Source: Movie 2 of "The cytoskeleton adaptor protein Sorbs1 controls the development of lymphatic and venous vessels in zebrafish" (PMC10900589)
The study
The authors made a zebrafish sorbs1 mutant with CRISPR/Cas9 (14-bp deletion, premature stop codon) and test what Sorbs1 does in blood and lymphatic vessel development, using live imaging of embryos and cultured human endothelial cells.

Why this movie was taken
It is one of two movies of homozygous sorbs1 mutants (with Movie 3), to compare with a control (Movie 1), during secondary sprouting from the posterior cardinal vein in the trunk. The embryo carries Tg(fli1a:eGFP)y1, which labels endothelial cells of arteries, veins and lymphatics; in the frames the signal appears dark on a white background. Single panel, region centred on the end of the yolk extension. Confocal z-series, 3 µm steps, one stack every 20 min; the methods give imaging from about 30 h post-fertilization, for up to 20 h, at 28 °C. About 40 distinct frames; no clock or scale bar is visible in the frames supplied.

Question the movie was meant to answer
In a sorbs1 mutant, how do sprouts from the vein behave over time, and how do they interact with neighbouring intersegmental vessels?

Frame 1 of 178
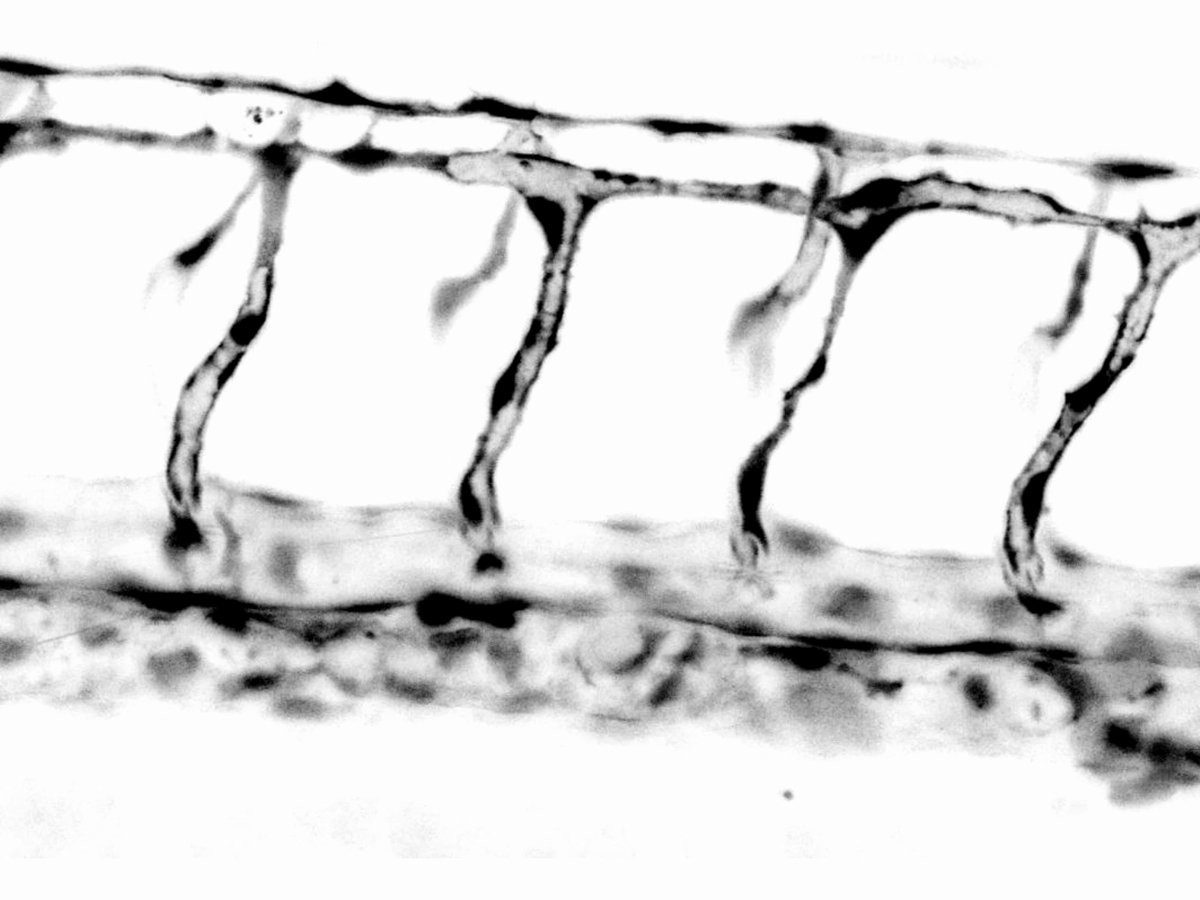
Secondary sprouting from the posterior cardinal vein is about to remodel a trunk network that is still essentially arterial. Four near-side intersegmental vessels (ISVs) already run from the dorsal aorta, the broad pale tube, to the paired dorsal longitudinal anastomotic vessels. Fli1a:eGFP outlines paired walls around a lumen in most of them, while the third is thin and probably not yet open along its middle. Fainter segments beside them belong to the opposite side. The vein lies beneath the aorta, beyond a strongly labelled endothelial boundary.

In wild-type embryos, Vegfc–Flt4 signalling drives venous cells dorsally from about this stage. Roughly half of the arterial ISVs gain a lasting link to such a sprout, lose their aortic root and become veins. Most of the others join a sprout only transiently, as a lumenised three-way connection; that sprout then lets go and supplies lymphatic precursors at the horizontal myoseptum (PMC6737902). Sorbs1 is an adaptor linking adhesions to actin, so its loss could affect sprout emergence, migration, or attachment and detachment at ISVs.

Here primary sprouting has clearly succeeded without functional Sorbs1. No venous sprout has climbed past the aorta, and no parachordal cells lie between the ISVs. A short, faint process rising from the artery–vein boundary across the aorta beside the first ISV is the best candidate for an early sprout, although one frame cannot prove its venous origin.

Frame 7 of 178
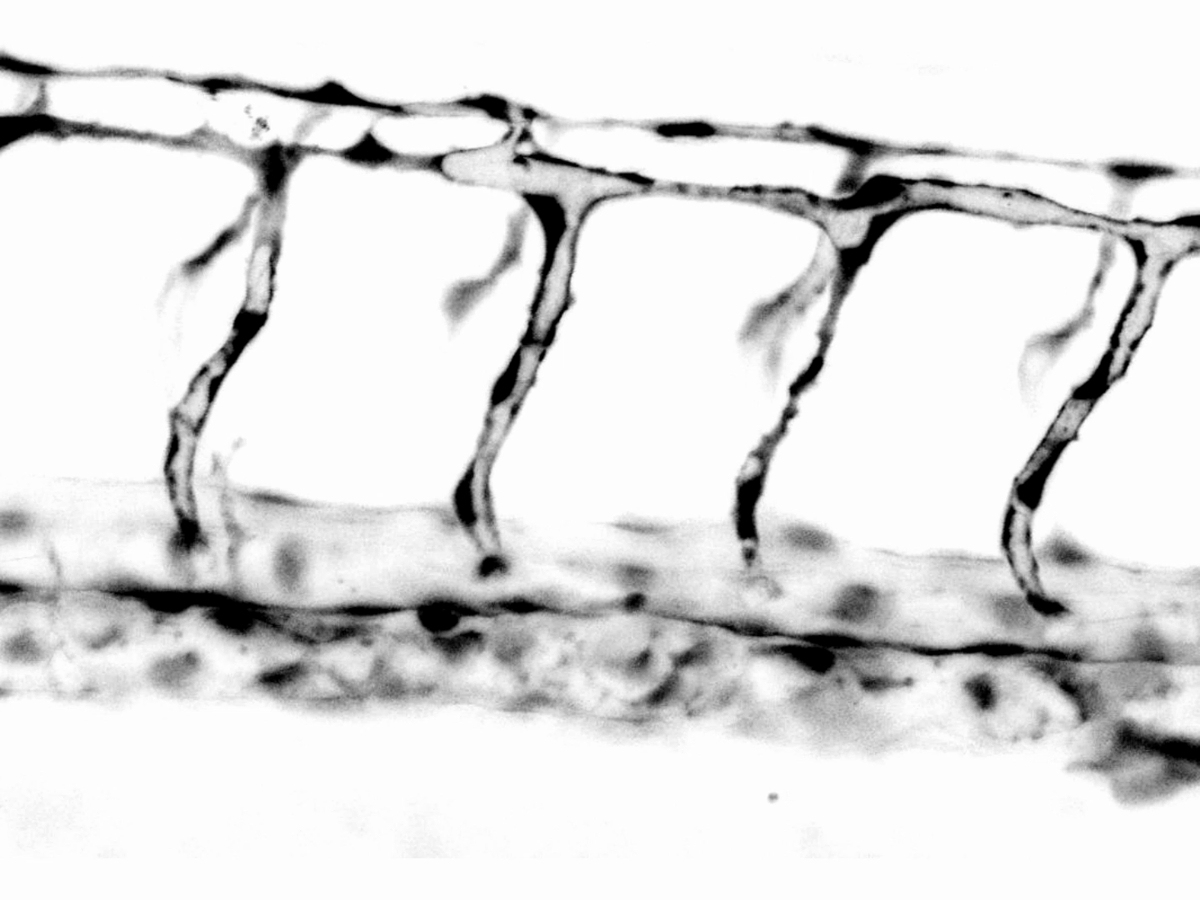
A venous sprout is probably now climbing dorsally beside the first ISV. Its thin, faint endothelial process crosses the aorta and sends fine, filopodia-like tips just past the aortic roof. Ahead of this ISV, a second, fainter process has begun to rise from the artery–vein boundary and reaches only part-way across the aorta. The bulky cells below the second ISV have become more compact without extending upward, so they give no sign of sprouting. This mutant can therefore apparently start secondary sprouting and extend protrusions without functional Sorbs1. The climbing process runs close to the ISV, but no connection is evident.

Meanwhile the primary network is still opening. In the third ISV, a pale pocket has appeared above its lower cell body and the lumen at its dorsal junction has widened, while its middle stays thin. Separate lumen pockets are probably expanding and have yet to join. All four ISVs still reach the aorta, with no visible detachment.

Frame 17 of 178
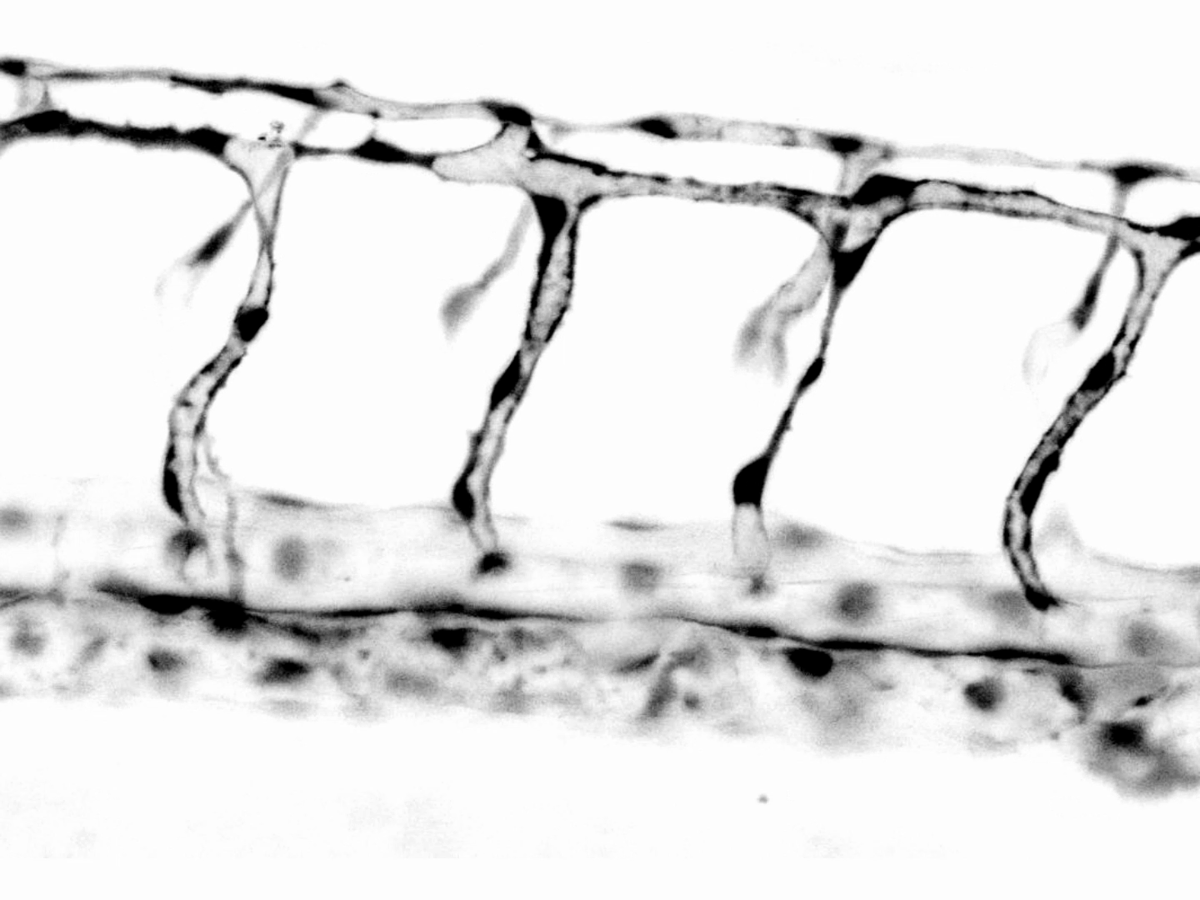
The venous sprout has turned toward the first ISV and is probably making contact with it. Its branched tip first pointed up beside the artery, then bent over and now lies against the lower ISV wall, while its thin stalk can be followed across the aorta to the artery–vein boundary. In this mutant, then, a sprout can find a neighbouring ISV. Touching is not joining, though: no shared lumen is visible and the ISV keeps its aortic root. A second faint process crossing the aorta ahead of this ISV may be another sprout.

In the third ISV, the lowest endothelial cell body has rounded up and moved dorsally out of the aortic region, leaving a pale, thin-walled base that widened behind it. Aortic pressure is probably inflating this base. The pocket I noted above that cell is no longer visible and the middle is still thin, which weakens my idea of steadily expanding pockets. At the first ISV's dorsal junction the lumen widened, but the segment just below narrowed, so calibre is still fluctuating.

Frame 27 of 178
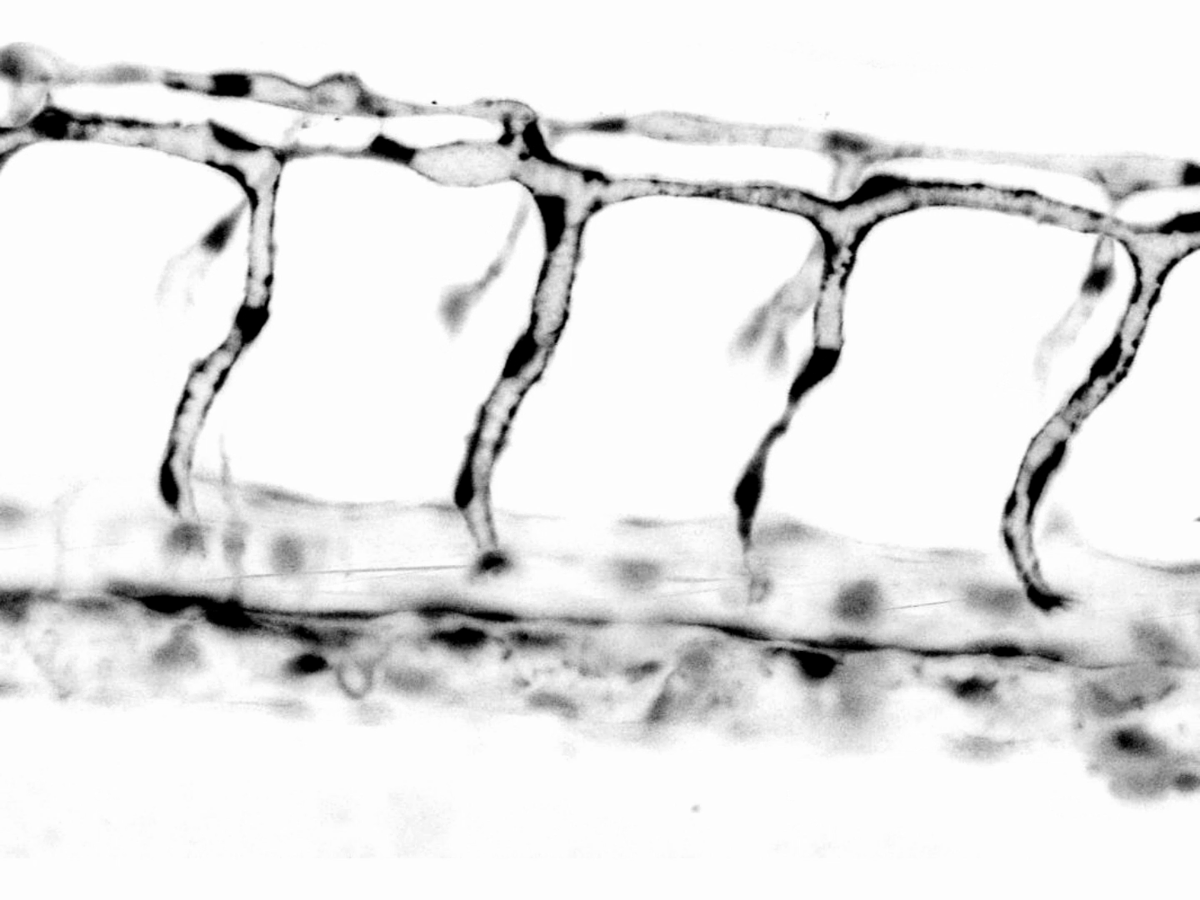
The venous sprout has let go of the first ISV, so the contact I described was transient. Its branched tip first swung away from the artery and stood upright, then thinned to a single fine spike just above the aortic roof, while the stalk over the aorta thickened slightly, possibly as cytoplasm or a nucleus moved up. The sprout is probably still probing through filopodial extension and retraction. Wild-type sprouts also probe this way, so one release does not reveal an adhesion defect in the mutant.

The third ISV is now opening from its dorsal end. An endothelial cell body moved down from the junction as a continuous lumen widened behind it, probably under pressure from the dorsal vessel. Its aortic base meanwhile collapsed to a thin strand, so the inflation I suggested there did not last; the strand still reaches the aorta, with no clear detachment. The first ISV's pinched upper segment has also opened into an even tube.

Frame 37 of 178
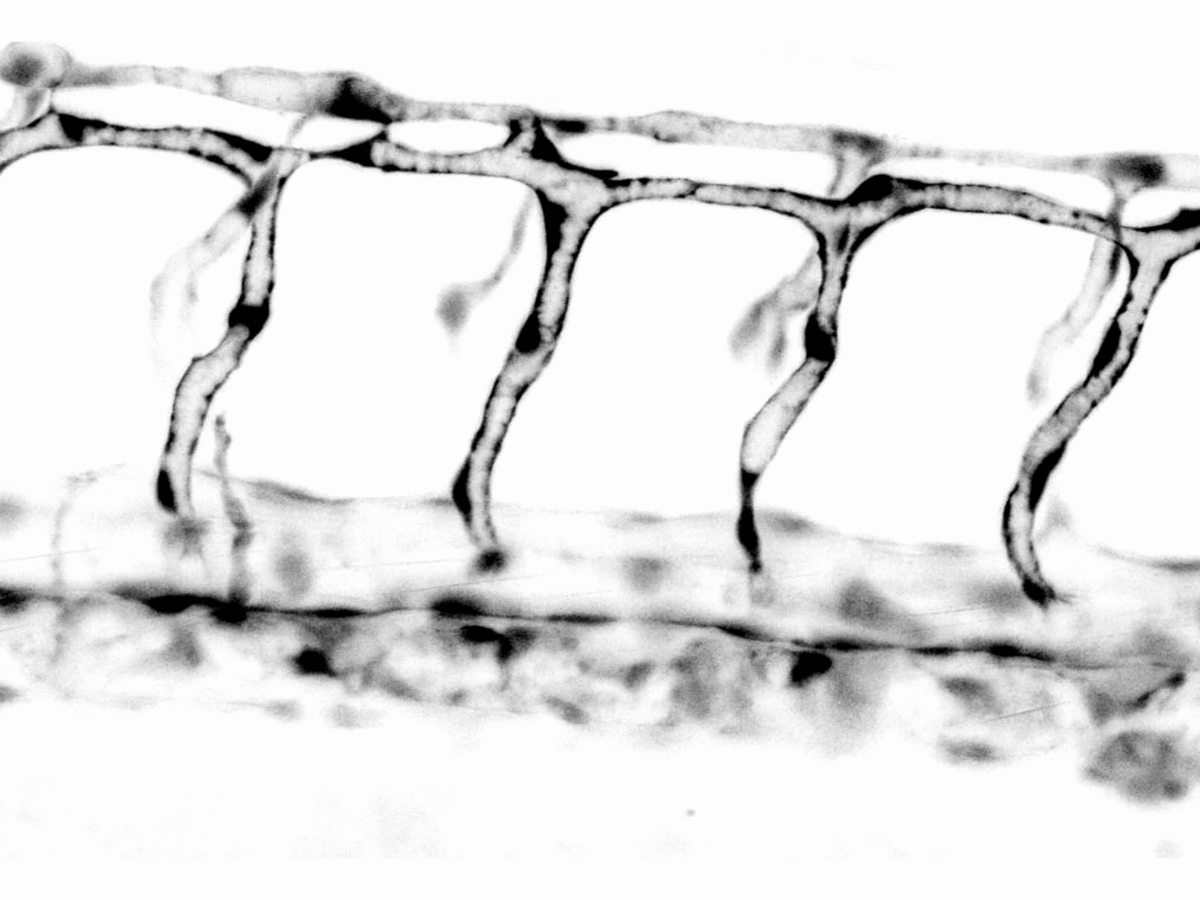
The venous sprout is still probing the first ISV, and it is also becoming sturdier. It leaned back until its tip lay against the artery's wall, then separated again, and it now stands upright as a thicker process with a small swollen tip just above the aortic roof. More cytoplasm has probably moved into it, though its net climb is small. Repeated contact without retention could reflect weak adhesion in the mutant, but ordinary exploration explains it equally well. Ahead of this ISV, the second process now spans the aorta and spreads fine branches at its roof, strengthening the case for a second sprout.

In the third ISV, the thin middle has abruptly inflated into a pale lumen between two endothelial cell bodies, mostly in the second half of the interval. Pressure from above probably forced it open, although continuity past the upper cell is unclear. Its base remains a narrow strand, so through-flow from the aorta is unlikely. In the dorsal vessel, the bulge before the second ISV has evened into a longer tube.

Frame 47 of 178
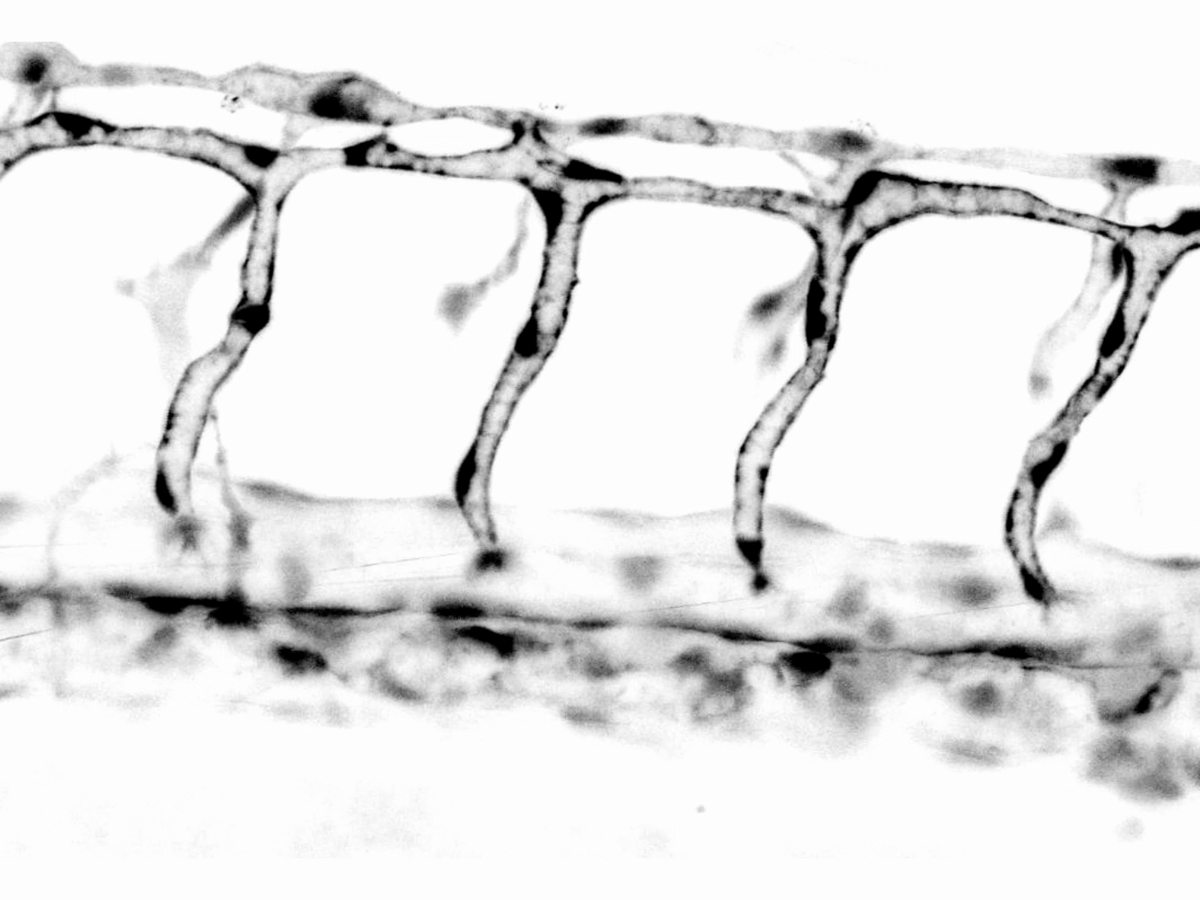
The third ISV has opened almost to the aorta. Its lower endothelial cell body was first driven down into a compact plug beneath a ballooned lumen, and the tube then evened out as the plug shrank to a small cap. The upper cell body moved dorsally and flattened against one wall, so the lumen now appears continuous with the dorsal vessel, supporting inflation from above. The evening-out probably reflects redistributed pressure and endothelial reshaping. Through-flow is unproven, because the cap still fills the base, where a short stub reaches into the aortic region.

The venous sprout touched the first ISV again: its tip spread into a small branched head against the artery, then narrowed to a fine spike that still leans on or beside the wall. Contact is thus renewed, perhaps held longer, but no shared lumen is visible. Ahead of this ISV, the second process now arches toward the artery's base, suggesting that it too is exploring this vessel.

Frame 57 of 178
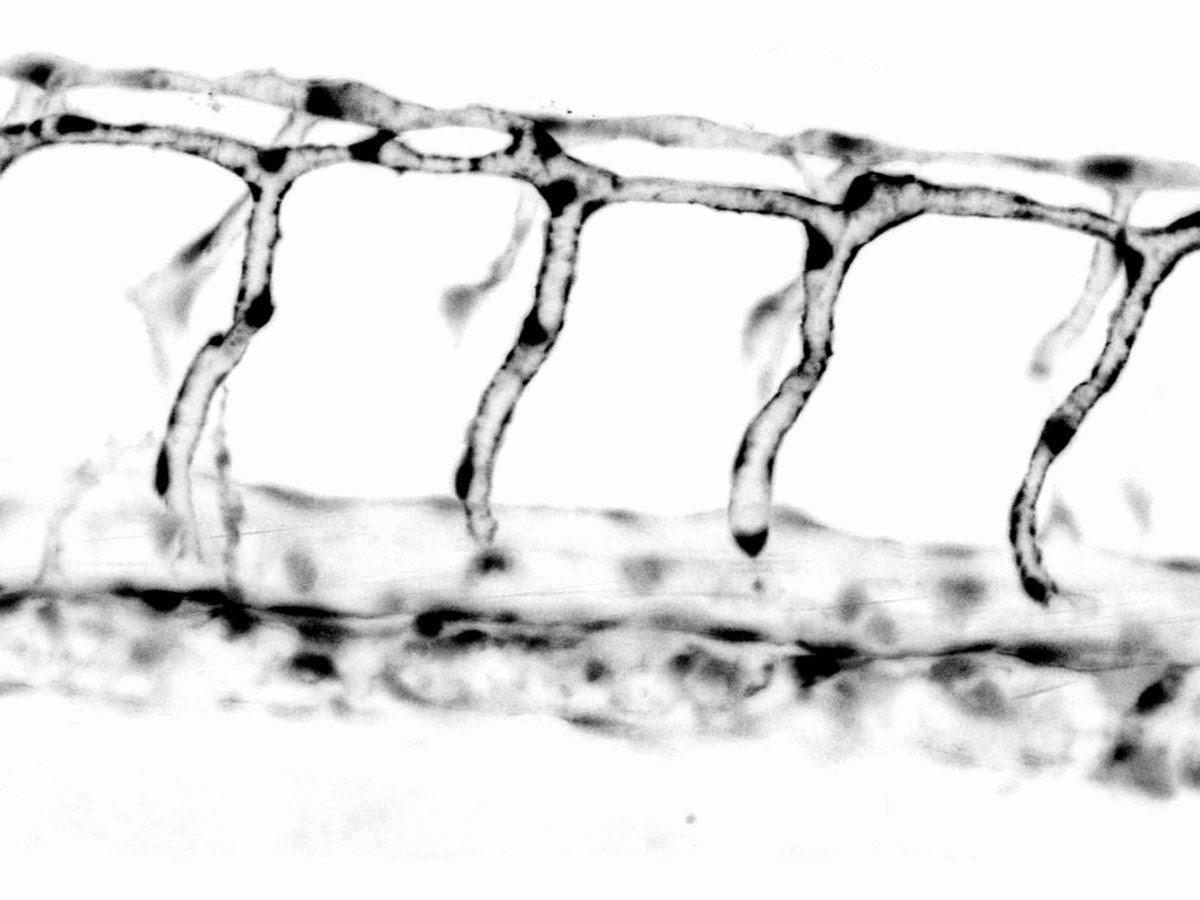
The third ISV now looks like a blind-ended tube that may be losing its aortic root. Its stub thinned away to an isolated speck over the aorta, while the endothelial cap rounded, rose slightly and now seals a widened lumen. Pressure from the dorsal vessel probably inflates it. In wild-type fish, aortic detachment usually follows connection to a venous sprout, but none is visible here, so plain regression is possible; a link too thin or deep to resolve is also possible.

In the third and fourth ISVs, the upper endothelial cell bodies moved dorsally to the junctions. Lower in the fourth, a cell body contracted into a compact plug beneath a briefly ballooned lumen. The first ISV's base has opened into a pale, thin-walled tube over the aorta.

The venous sprout has climbed a little and stands close beside the first ISV, still without a shared lumen. Ahead of it, the second process replaced its arch with short branches, so it is still exploring.

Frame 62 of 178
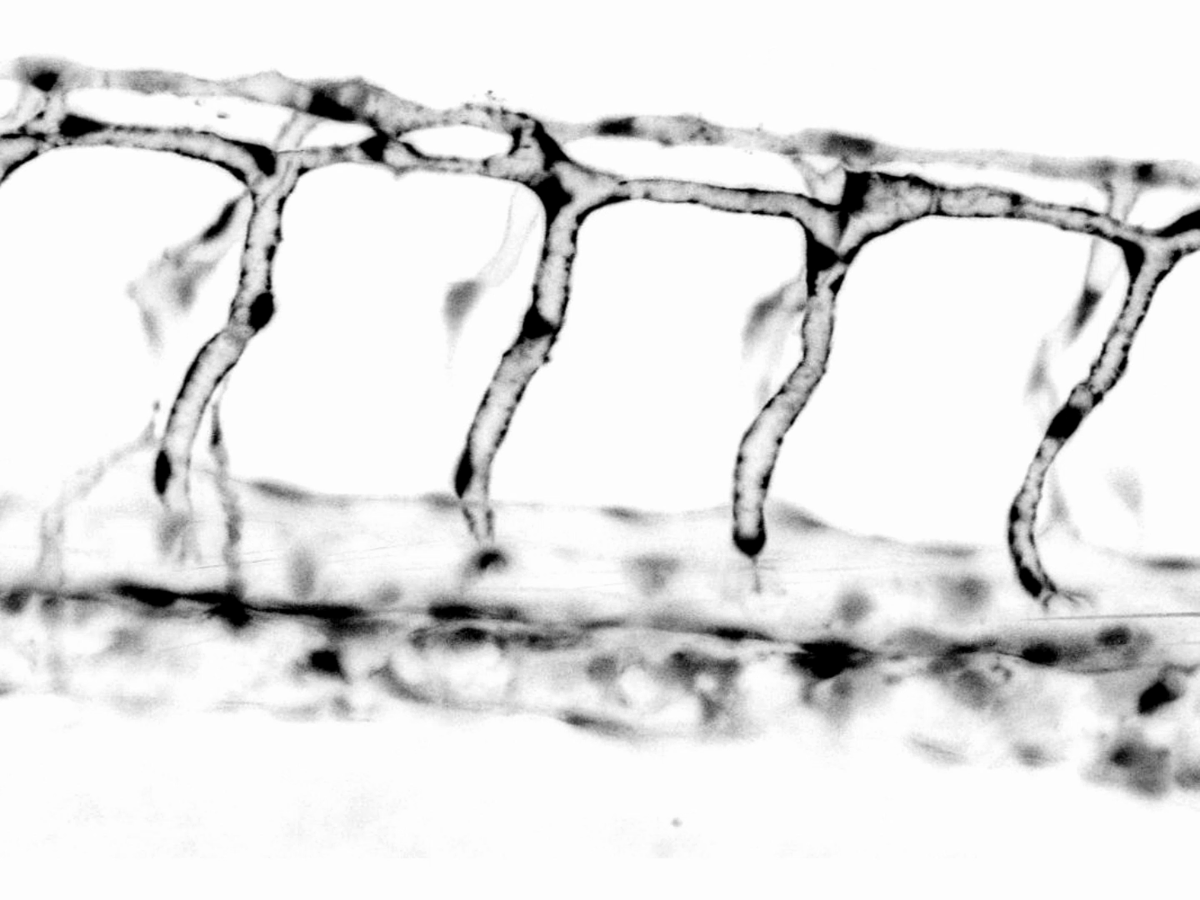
The second venous process has now reached toward the first ISV, leaving that artery flanked by two exploring processes. It drew its scattered tip branches into one smoother arch that ends in an upright spike beside the ISV's lower wall. The first sprout meanwhile thickened near its tip, which still leans on or beside the opposite wall. Without functional Sorbs1, venous cells can thus still extend and home in on an ISV, but no shared lumen shows that either has joined.

The third ISV's endothelial cap again sends fine strands into the aortic region, with small branches at their end. The isolated speck I described was therefore weak evidence of detachment: a thin root may persist, or the cap may be probing with filopodia. Its lumen narrowed slightly, so pressure on this apparently blind end probably fluctuates. The fourth ISV's base bears similar fine branches, while the second's crumpled base has straightened into a thin-walled tube reaching its aortic cell, consistent with a retained arterial connection.

